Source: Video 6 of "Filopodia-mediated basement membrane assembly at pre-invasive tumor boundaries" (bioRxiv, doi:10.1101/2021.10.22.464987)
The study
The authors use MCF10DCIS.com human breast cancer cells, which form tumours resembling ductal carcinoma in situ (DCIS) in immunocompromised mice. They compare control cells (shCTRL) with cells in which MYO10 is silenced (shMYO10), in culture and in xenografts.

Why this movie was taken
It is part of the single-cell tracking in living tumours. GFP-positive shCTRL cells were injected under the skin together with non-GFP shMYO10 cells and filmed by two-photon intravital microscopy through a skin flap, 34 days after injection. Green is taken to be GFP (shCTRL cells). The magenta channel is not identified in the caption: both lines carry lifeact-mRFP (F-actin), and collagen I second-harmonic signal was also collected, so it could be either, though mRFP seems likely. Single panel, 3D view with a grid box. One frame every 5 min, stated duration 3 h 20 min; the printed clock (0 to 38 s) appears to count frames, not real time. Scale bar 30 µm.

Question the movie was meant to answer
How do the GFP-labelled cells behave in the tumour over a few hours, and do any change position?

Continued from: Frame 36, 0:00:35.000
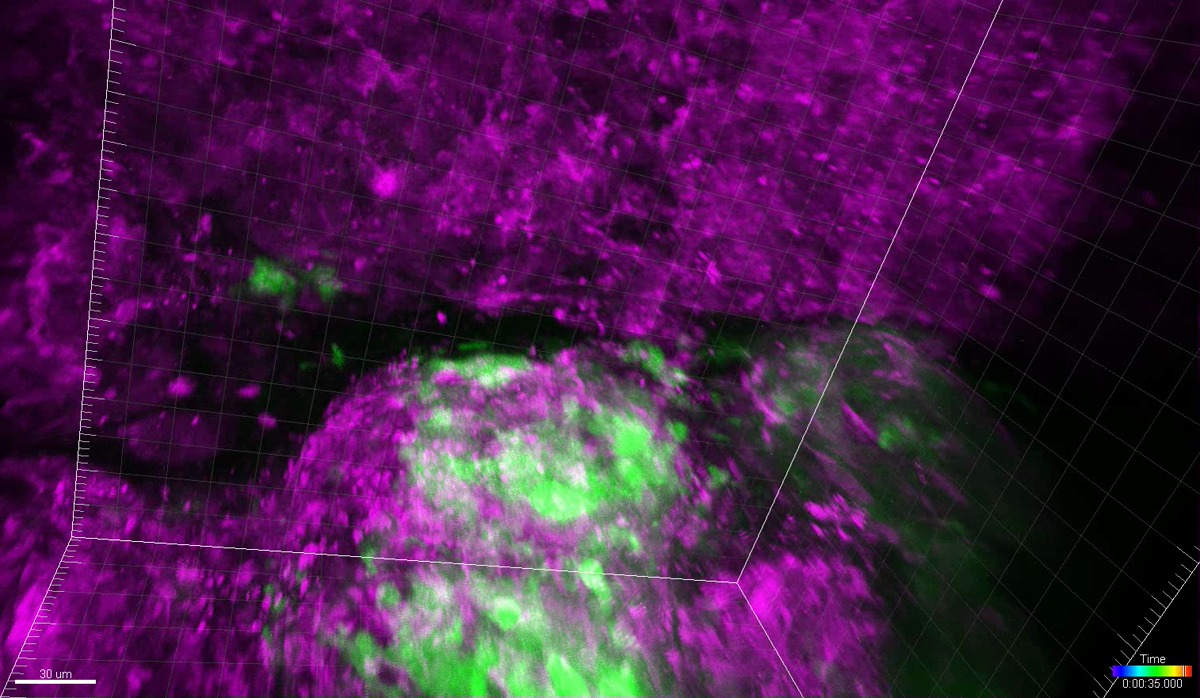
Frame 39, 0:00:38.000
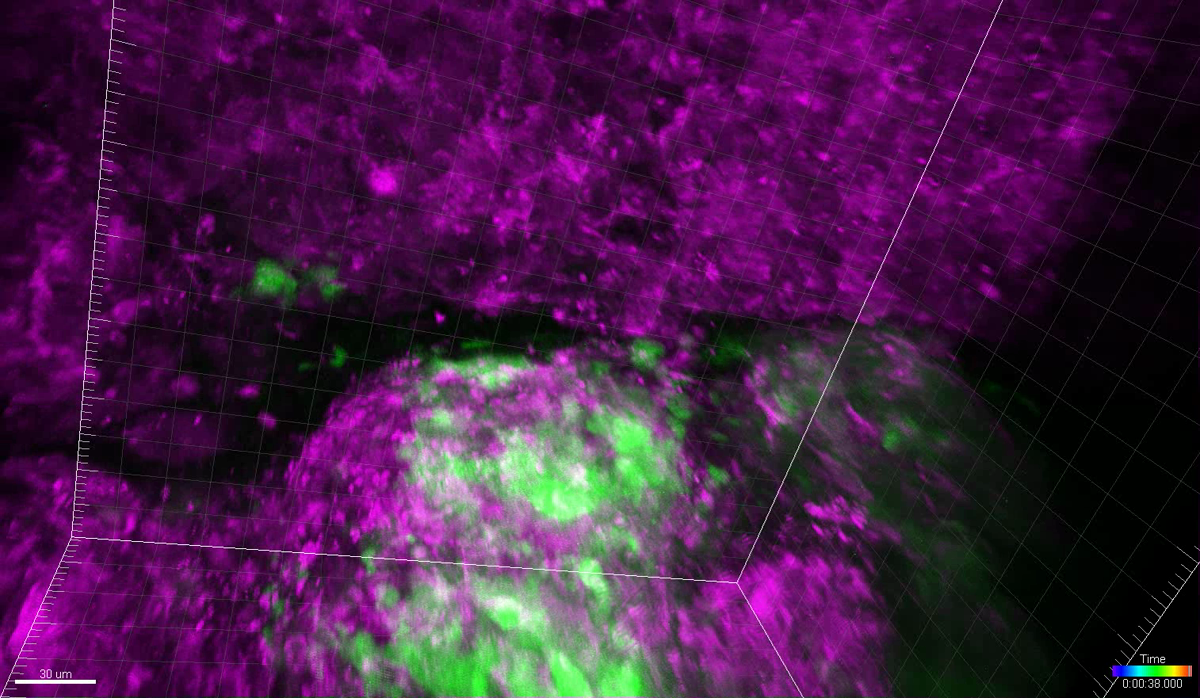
A GFP-positive body at the nest's edge is stretching out into the cleft. Over 15 real minutes the compact body at the flank lengthens from about 9 to 17 µm: its front advances roughly 10 µm along the cleft while its rear stays against the nest, and it ends as two joined lobes. This resembles the first escape into the gap in its early stage, though slower, and probably reflects a boundary cell protruding into open space. It has not detached, and a cell rising from depth remains possible.

The second GFP-positive object, beside the nest cap, appears to finish pulling itself together. The strand that ran from it along the nest edge is mostly gone by 10 real minutes, leaving a compact body about 10 to 12 µm across. This favours one stretched cell over two neighbours. However, an unlabelled body in the gap dims at about the same time, so a small depth shift may have hidden part of the strand.

The detached pair stays stalled, its lobes still 15 to 20 µm apart, and the fleck nearer the nest keeps its place.

Over roughly three hours, then, GFP-rich domains inside the nest stay put, while a few objects at its margin move in bursts. Tight packing and neighbour adhesion probably hold the majority. Because MYO10-silenced cells cannot be identified here, the movie cannot show whether MYO10 causes this difference, nor exclude host cells carrying GFP.

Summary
Densely packed DCIS-like nests restrain most of their cells, probably through neighbour adhesion and a surrounding boundary, while a few GFP-positive objects move at the margin. Times assume 5 min per clock unit. From about 15 to 35 min, a thin GFP-positive body extends about 45 µm from the nest cap into the adjoining gap, at up to about 3 µm/min. By 50 min it has separated, forked and compacted. It then re-extends away from the nest (50 to 100 min), collapses its rear and forms a side lobe (100 to 125 min), and stalls until 190 min as two GFP-positive lobes, either one stretched cell or two neighbours. A second object appears in the cleft between nests at 100 min, elongates into a beaded pair, and is compact by 190 min. From about 125 min, GFP-positive bodies on the nest flank facing the cleft enlarge, and between 175 and 190 min one stretches about 10 µm into the cleft. GFP-rich domains inside the nest keep their places. Their internal pattern changes gradually throughout and the neighbouring lobe fades, which probably reflects tissue settling and depth shifts, perhaps with slow local rearrangement.

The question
The movie answers this partly. Most GFP-positive cells stay put: the nest's dense cluster keeps its position from clock 0 to 38, and recognisable landmarks in it shift by only about 2 to 7 µm, similar to the surrounding tissue. At least one GFP-positive object clearly changes position. It is stretched beside the cap at clock 7, lies well away in the gap at clock 20, and remains there at clocks 30 and 38. Neighbouring bodies in the gap move only about 1 µm during its fast advance and about 9 µm over the whole movie, so drift cannot explain it. The cleft object at clocks 20, 30 and 38 changes shape, but its origin is hidden; the flank body at clocks 35 to 38 extends but stays attached. Individual packed cells cannot be followed reliably, and the movers could be host cells carrying GFP. MYO10-silenced cells are not identifiable, so MYO10's role remains untested.

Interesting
First, the cell in the gap moves by bursts, forking, retraction and pauses. It may be switching between elongated and amoeboid-like movement as confinement changes. I am confident of the shape sequence, but not of the mechanism or tumour identity. Imaging faster with a human-specific nuclear label and macrophage label, then inhibiting ROCK, would test this.

Second, GFP-positive specks lie in the gap after the cell leaves. One marks the tip of its withdrawn arm and later fades, so it could be membrane or cytoplasm torn off during retraction. Another appears near it at about 120 to 125 min and grows, so it is more likely part of a cell coming into view. Confidence is low; either could be unrelated debris. A membrane reporter with viability dye, tracked in 3D, would distinguish these.

Third, GFP-positive cells form large patches rather than an even mixture, as they also do in a companion tile scan of the same mix. This could reflect clonal growth, sorting by adhesion, or uneven GFP expression. I am moderately confident of the patches, not their cause. Co-injecting two differently labelled control lines, alongside control and silenced mixtures, and sampling early to late would separate these.

